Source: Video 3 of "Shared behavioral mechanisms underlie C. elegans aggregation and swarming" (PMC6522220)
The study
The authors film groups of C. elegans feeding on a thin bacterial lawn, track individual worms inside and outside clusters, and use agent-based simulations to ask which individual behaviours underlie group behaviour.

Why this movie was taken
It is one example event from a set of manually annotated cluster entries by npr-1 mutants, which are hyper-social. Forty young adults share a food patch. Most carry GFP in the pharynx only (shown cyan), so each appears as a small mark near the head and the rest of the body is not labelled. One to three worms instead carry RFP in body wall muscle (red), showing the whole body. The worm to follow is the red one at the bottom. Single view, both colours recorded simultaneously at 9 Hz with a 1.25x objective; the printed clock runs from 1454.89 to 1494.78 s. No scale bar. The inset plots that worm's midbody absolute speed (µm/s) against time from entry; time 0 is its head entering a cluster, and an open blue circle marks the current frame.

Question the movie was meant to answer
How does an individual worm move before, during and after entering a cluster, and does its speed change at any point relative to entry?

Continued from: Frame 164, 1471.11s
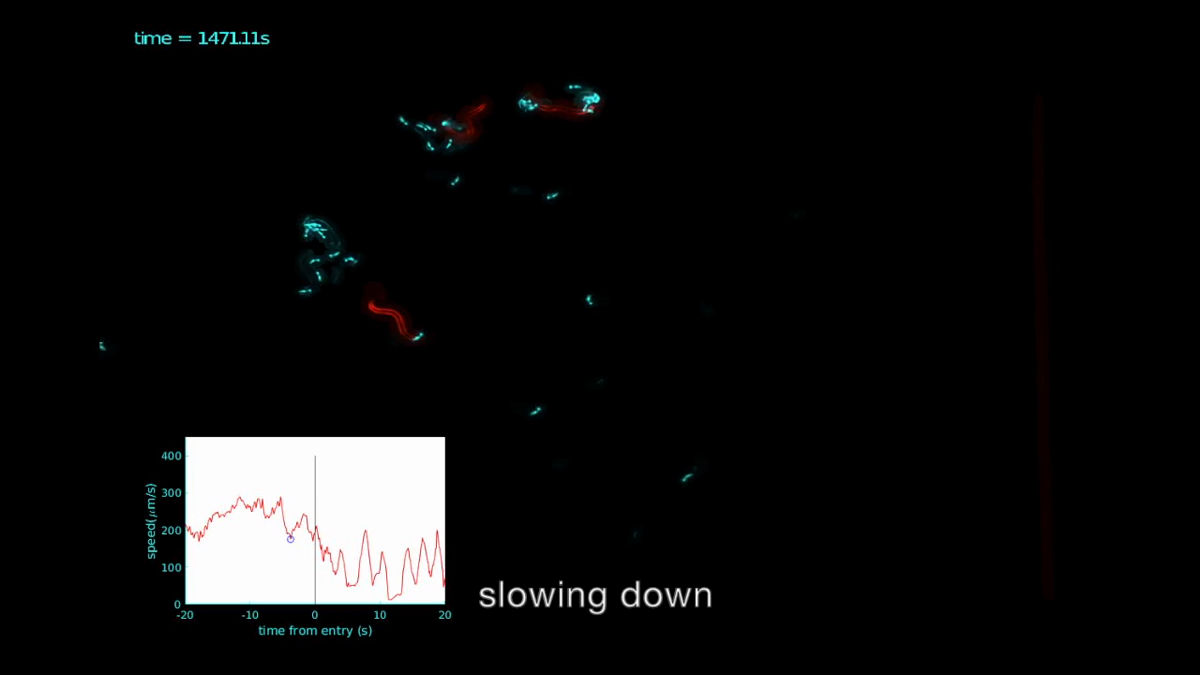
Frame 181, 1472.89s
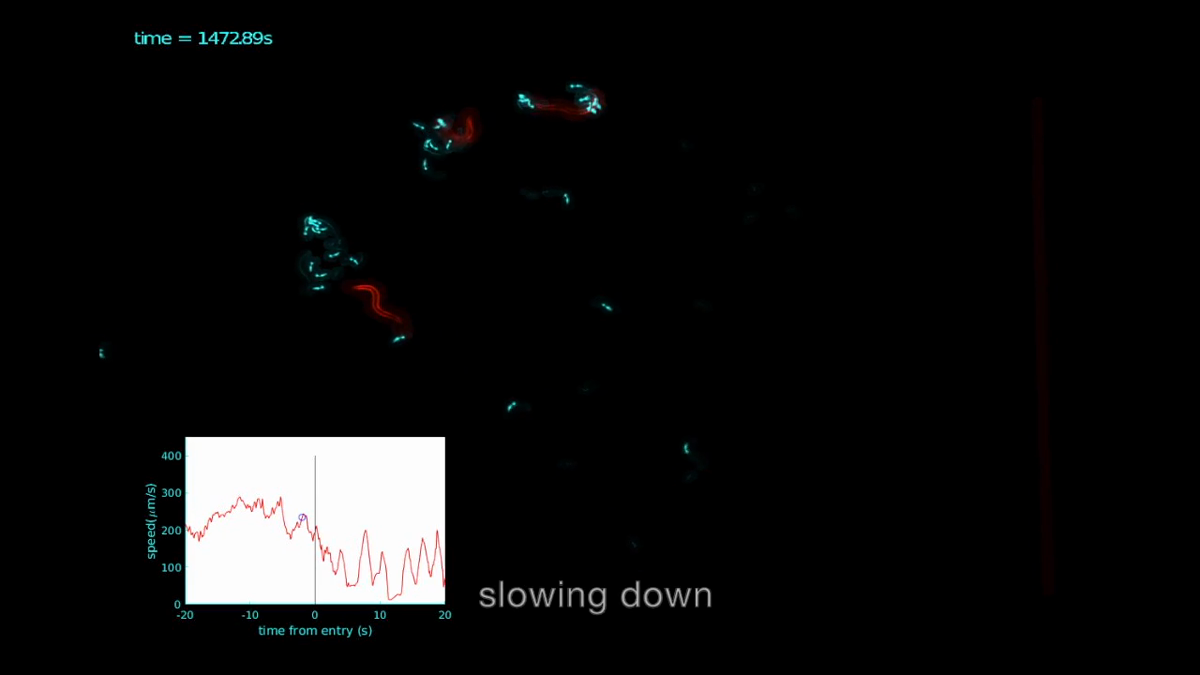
The tracked worm regains speed just before entry, so the earlier drop was a brief deceleration rather than the start of a lasting stop. Midbody speed climbs from about 175 to 235 µm/s, 1.9 s before entry, but stays below the earlier peak near 290. Its head swings toward the nearest group as the body advances about a third of its length, continuing the forward wave. Its own approach closes the gap to the nearest GFP head, which holds its place at the group's near edge, to about 0.4 body length. The group's lowest heads shift toward it and are about half a body length away. An unlabelled body could already be touching it.

The passing GFP head turns back and slides across the tracked worm's tail, travelling the same way for a moment. Speed recovers despite this close overlap, which weakens my suggestion that contact or drag caused the drop.

At the group with the curling RFP worm, a solitary head turns and reaches the edge, a probable entry, while that RFP worm bends tightly again. Individuals are therefore steering in while members stay active.

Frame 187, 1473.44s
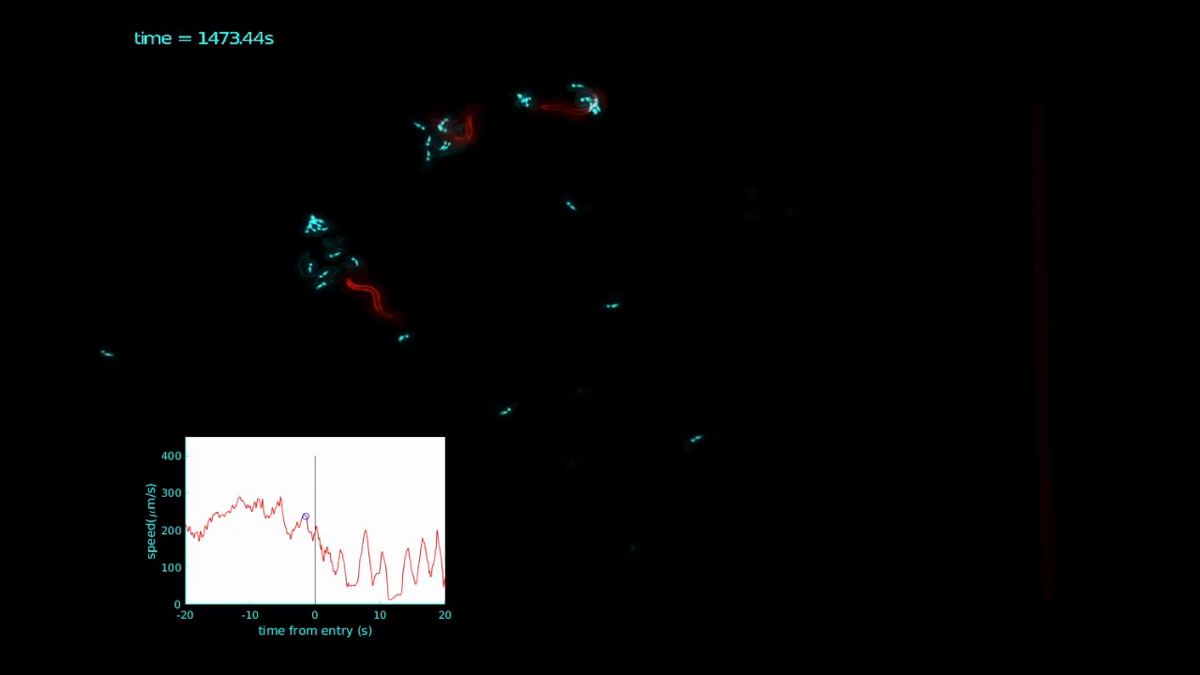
The tracked worm makes its final approach at near-cruising speed, 1.4 s before entry. Midbody speed holds at about 235–240 µm/s, so the recovery has levelled off and no lasting slowdown has begun outside the group. The head bends out of its sideways swing toward the nearest pharynges while the rear is drawn along behind, so the forward wave continues. In this case the turn that brings the head in is an ordinary phase of the crawling rhythm, though a local oxygen or chemical cue could be biasing it. The closest GFP heads are now roughly a quarter of a body length away. Their unlabelled bodies may already be in contact with it.

The GFP head by its tail stays behind as the tail pulls away, so the two worms are separating.

In the receiving group, the lowest head reorients and the far pack tightens. At the group with the curling RFP worm, the newly arrived head pushes farther inward, strengthening the case for an entry. Solitary worms elsewhere keep turning independently.

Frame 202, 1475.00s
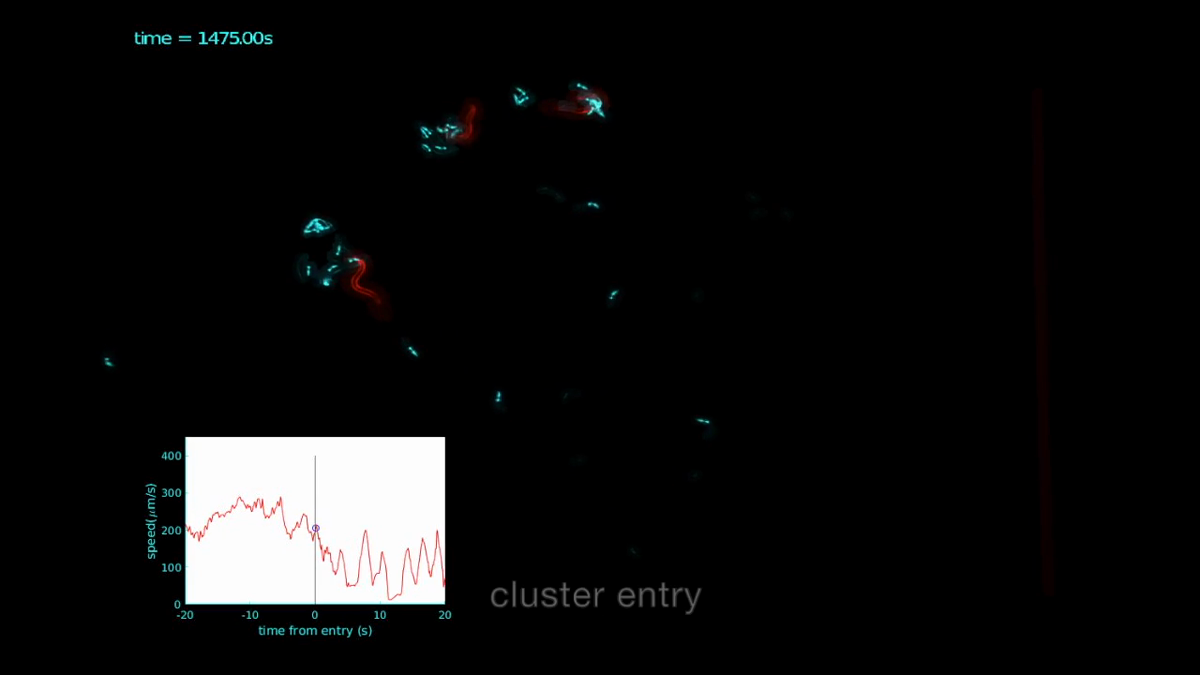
The tracked worm puts its head into the group while still crawling, so entry here does not bring an immediate stop. Its body advances about a third of its length as the head swings along the group's near side, then hooks inward until its tip meets a GFP pharynx at the edge. The bends behind follow, so the forward wave carries it in. Midbody speed falls from about 240 to 185 µm/s just before entry, then recovers to roughly 205. That remains above the earlier 175 dip, so the inset's larger decline comes after the head arrives. Touch, drag from neighbours, or locally lower oxygen around packed, respiring bodies could begin to slow it, but this movie cannot separate them.

The GFP head left behind its tail turns and retreats instead of following, by reversal or reorientation. In the curling RFP worm's group, outlying heads draw into a more compact pack as that worm opens its bend, so its members remain active.

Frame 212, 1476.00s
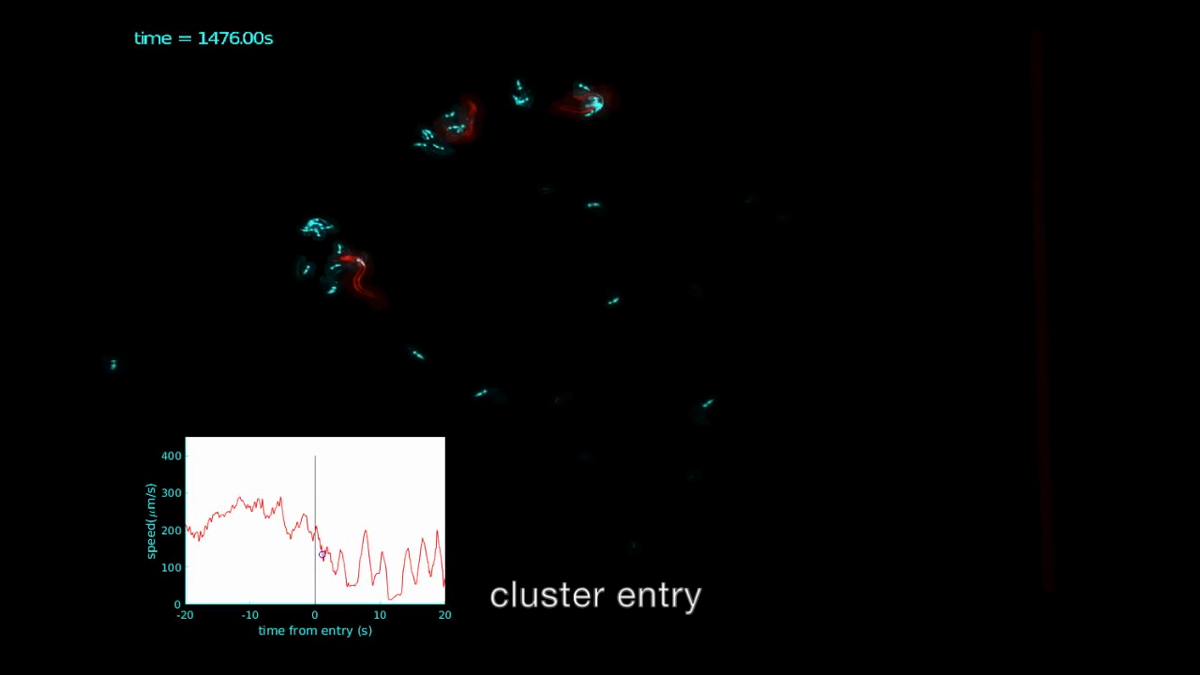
The tracked worm keeps pushing its head into the group, but slows sharply within a second of entry. Its midbody speed falls from about 205 to 135 µm/s, below the 175 dip on approach. The tip bends past the edge pharynx toward the group's interior and the tail is drawn in slightly, so it is still moving forward, with neither a stop nor a visible reversal. Most of its body remains outside the group, so the drop needs only the front end inside. That fits head sensory input damping the motor circuit, but drag from unlabelled neighbours is equally possible. The inset's later rebounds mean the speed will fluctuate.

The edge GFP head slides rearward along the tracked worm's anterior bend and overlaps it, making close contact likely. The GFP head left behind retreats farther with little change of heading. Two solitary heads farther off swing widely, so roaming continues outside while this worm slows. Another RFP worm bends around its neighbouring pharynges, again showing active members.

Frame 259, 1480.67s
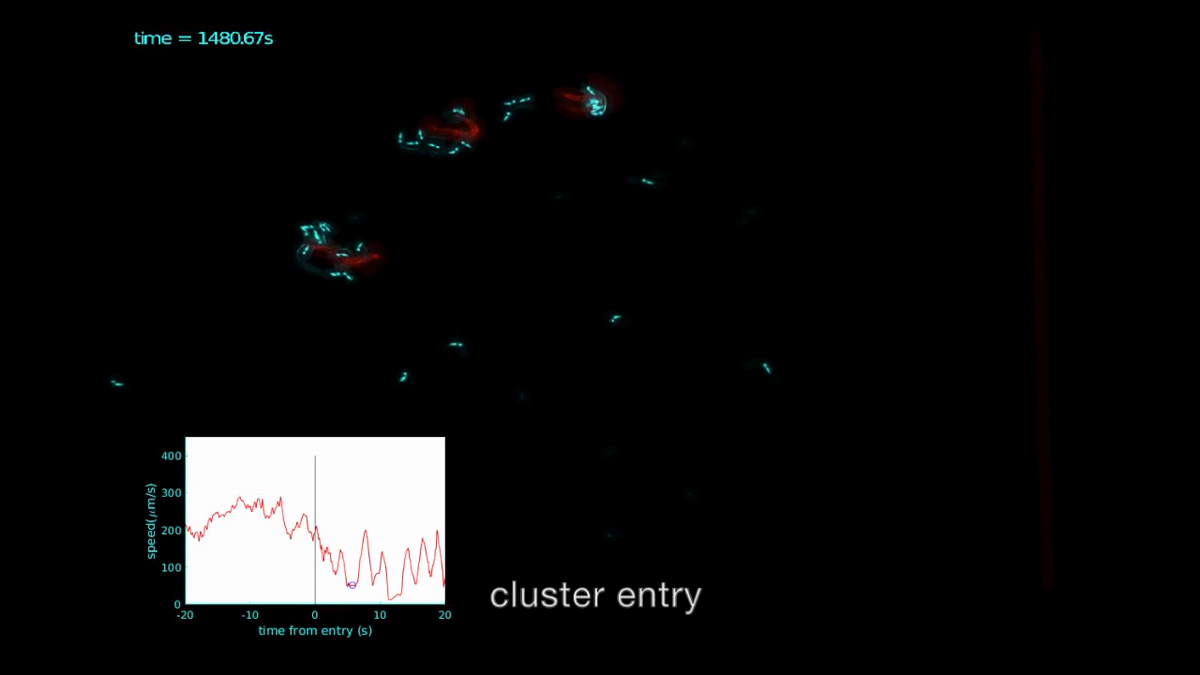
The tracked worm has now drawn its whole body into the group and nearly stopped progressing, about 5.8 s after head entry. Its midbody speed falls from about 135 to 90 µm/s, rebounds briefly to 145, then drops and stays near 50, roughly a fifth of its roaming rate. Its head threads between the pharynges toward the upper pack while the rear follows. In the last second the head end stays put and the tail straightens outward, so it may be pausing or starting a small reversal. In other work, lower oxygen slows npr-1 worms; crowded respiration could act that way here, as could touch or drag.

Neighbouring heads line up along its body, and those outlying on the far side join the pack, so the loose group becomes compact. In the curling RFP worm's group, one head pushes out beyond the edge, then turns or backs up and returns, a behaviour that would retain members. Solitary worms keep roaming.

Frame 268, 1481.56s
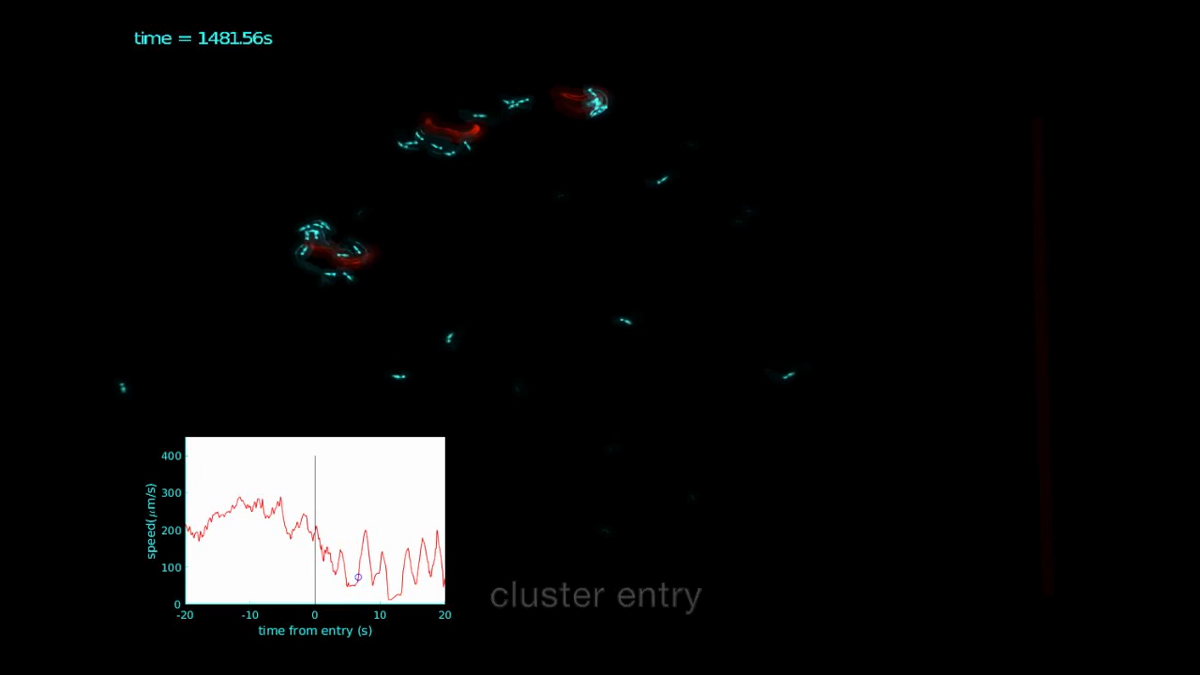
The tracked worm remains nearly halted inside the group, and its midbody only begins to move faster 6.7 s after entry. Midbody speed stays near 50 µm/s for most of the interval, then lifts to about 70. Its head end holds position among the pharynges while the tail draws in slightly, undoing the earlier outward straightening. This favours a pause over a sustained reversal, though absolute speed gives no direction. Slowing after entry is probably a lowered motor drive, but neighbours blocking the body would look the same.

Its upper neighbours realign into a tighter arc, so the group rearranges around a nearly stationary member. The curling RFP worm opens its hook into a shallow bend. The GFP head that had just pushed out and come back now slides along that worm to its other end, so returning to the edge has not clearly settled it and it may be leaving. Two outlying heads between the groups draw together.

Solitary heads vary over the same second, from under a tenth to about a third of a body length. The faster ones show the slowing is not patch-wide, but some isolated worms also travel little, so local conditions in the group are only part of the picture.

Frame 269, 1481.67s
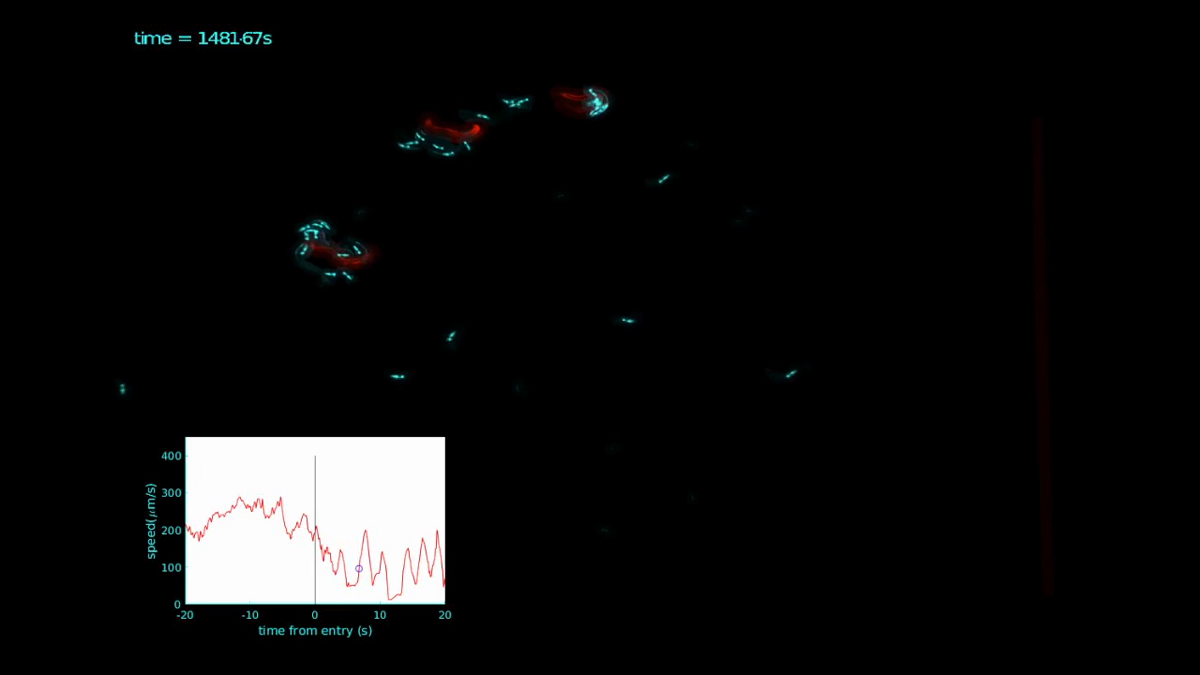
The tracked worm's midbody starts to move faster inside the group, 6.8 s after entry. Its speed rises from about 70 to 95 µm/s in one frame, on the steep part of the rebound that the inset shows climbing to about 200. At this rate it moves only about 10 µm, roughly a hundredth of a body length, so its posture looks unchanged and the direction cannot be read. The quick recovery fits a motor circuit that is intermittently suppressed rather than switched off, though neighbours shifting against it could also move its midbody.

The pharynges around it hold their arrangement. At the curling RFP worm's group, the head sliding along the edge moves slightly farther outward, still only a possible departure. Several solitary heads shift more than the tracked worm in the same instant, consistent with continued roaming outside, while one beside them barely moves, so not every isolated worm is travelling fast.

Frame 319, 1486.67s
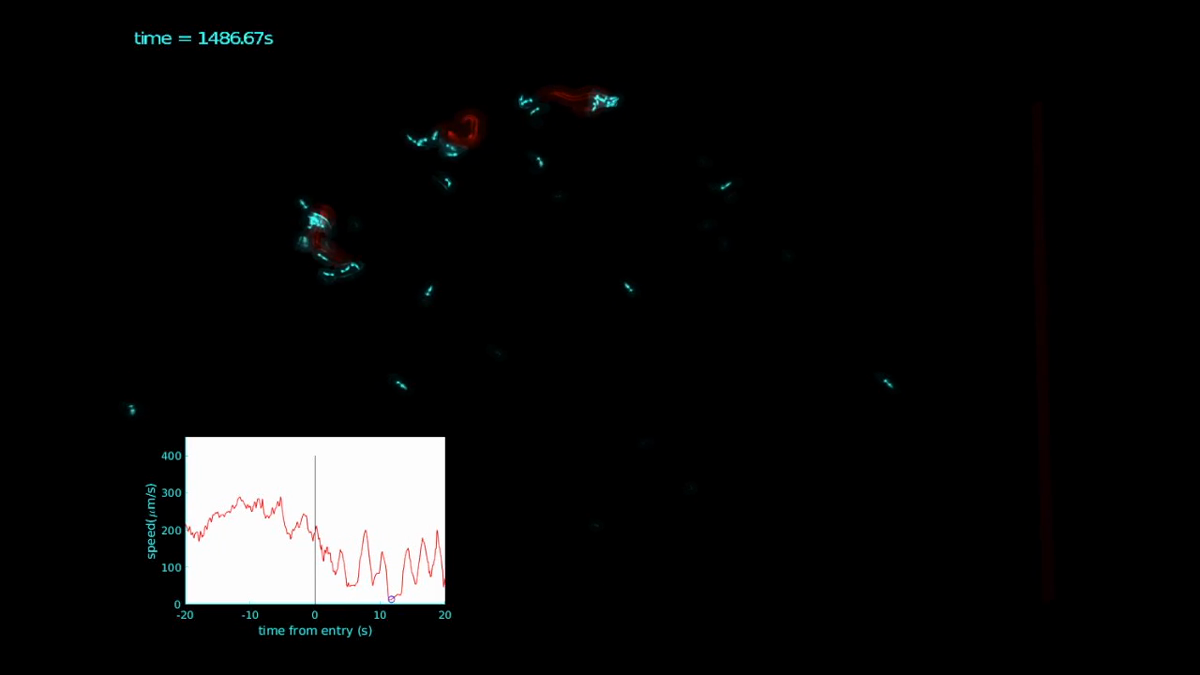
The tracked worm moves within the group in two short bursts, then almost stops, 11.8 s after entry. Midbody speed peaks near 200 µm/s, falls to about 50, rebounds to 140, then drops to roughly 15, the lowest yet. Its head end bends through the upper pack and emerges at the pack's far edge while the tail draws in behind, so the bursts carry it mostly forward. This fits fluctuating motor drive, though close-packed neighbours could also block and release it. The worm stays in contact with the group without being immobile.

The possible departure from the curling RFP worm's edge is now convincing: that GFP head, the one that had earlier gone out and come back, continues past the neighbouring heads into open lawn. Turning back at the edge therefore delayed this animal's exit by a few seconds rather than preventing it. Another head leaves the lower edge, while the RFP worm curls into a near ring, so curling does not retain its neighbours. At the farthest group, the RFP body straightens as the ring of pharynges loosens.

Outside, one distant worm travels about 1.4 body lengths while another mostly turns in place, so slowing is still not patch-wide.

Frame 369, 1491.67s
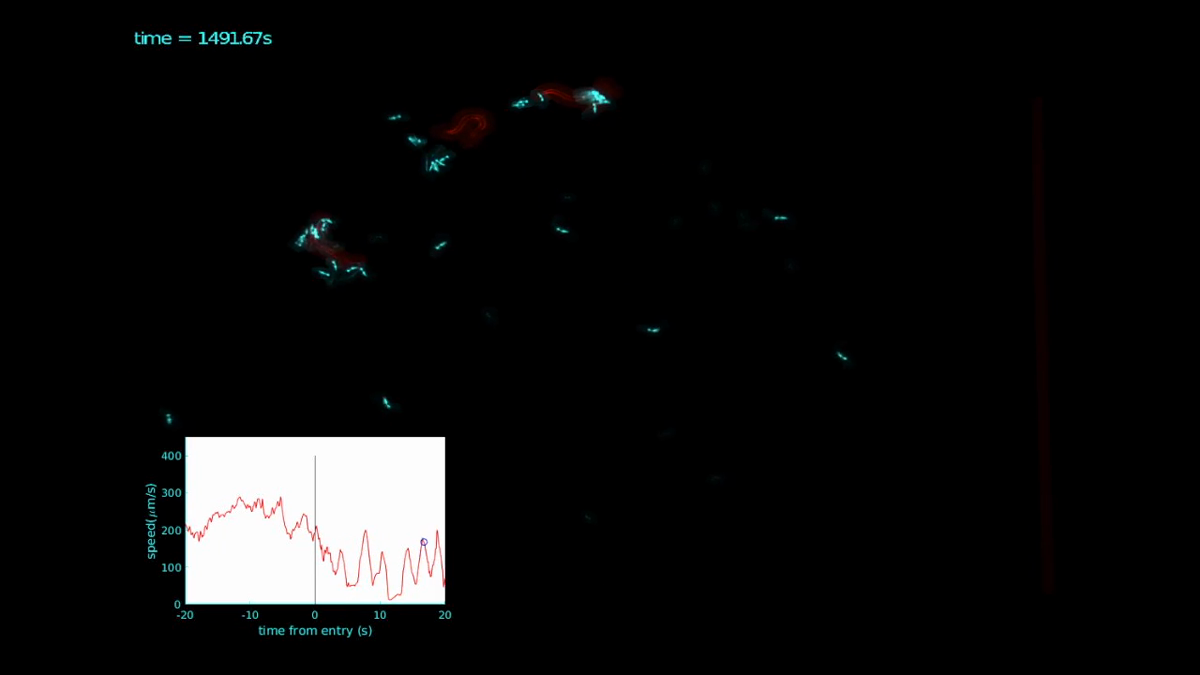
The tracked worm cycles between near-standstill and short bursts inside the group, 16.8 s after entry, probably changing direction between bursts. Midbody speed stays near 15–25 µm/s until about 13 s, peaks near 150, falls to about 55, then rises to around 180 and begins to fall. Its head end first arches over the upper pack and pulls partly back as the first burst fades; during the second burst it recedes again while the tail pushes out past the lower pharynges. This favours a short reversal, which would expose the head again to neighbours or lower oxygen and help retain it. Overlapping bodies keep that tentative, and being pushed is possible.

The departed GFP head continues into open lawn, confirming its exit. The other head I described as leaving that group's lower edge instead ends within a compact pack as both converge, so leaving can be brief. The curled RFP worm opens from a ring to a hook and its packed neighbours separate from it, while another head moves outward. Solitary worms keep moving. One roams past the tracked worm's group at roughly a body length from its nearest head, without closing in or joining.

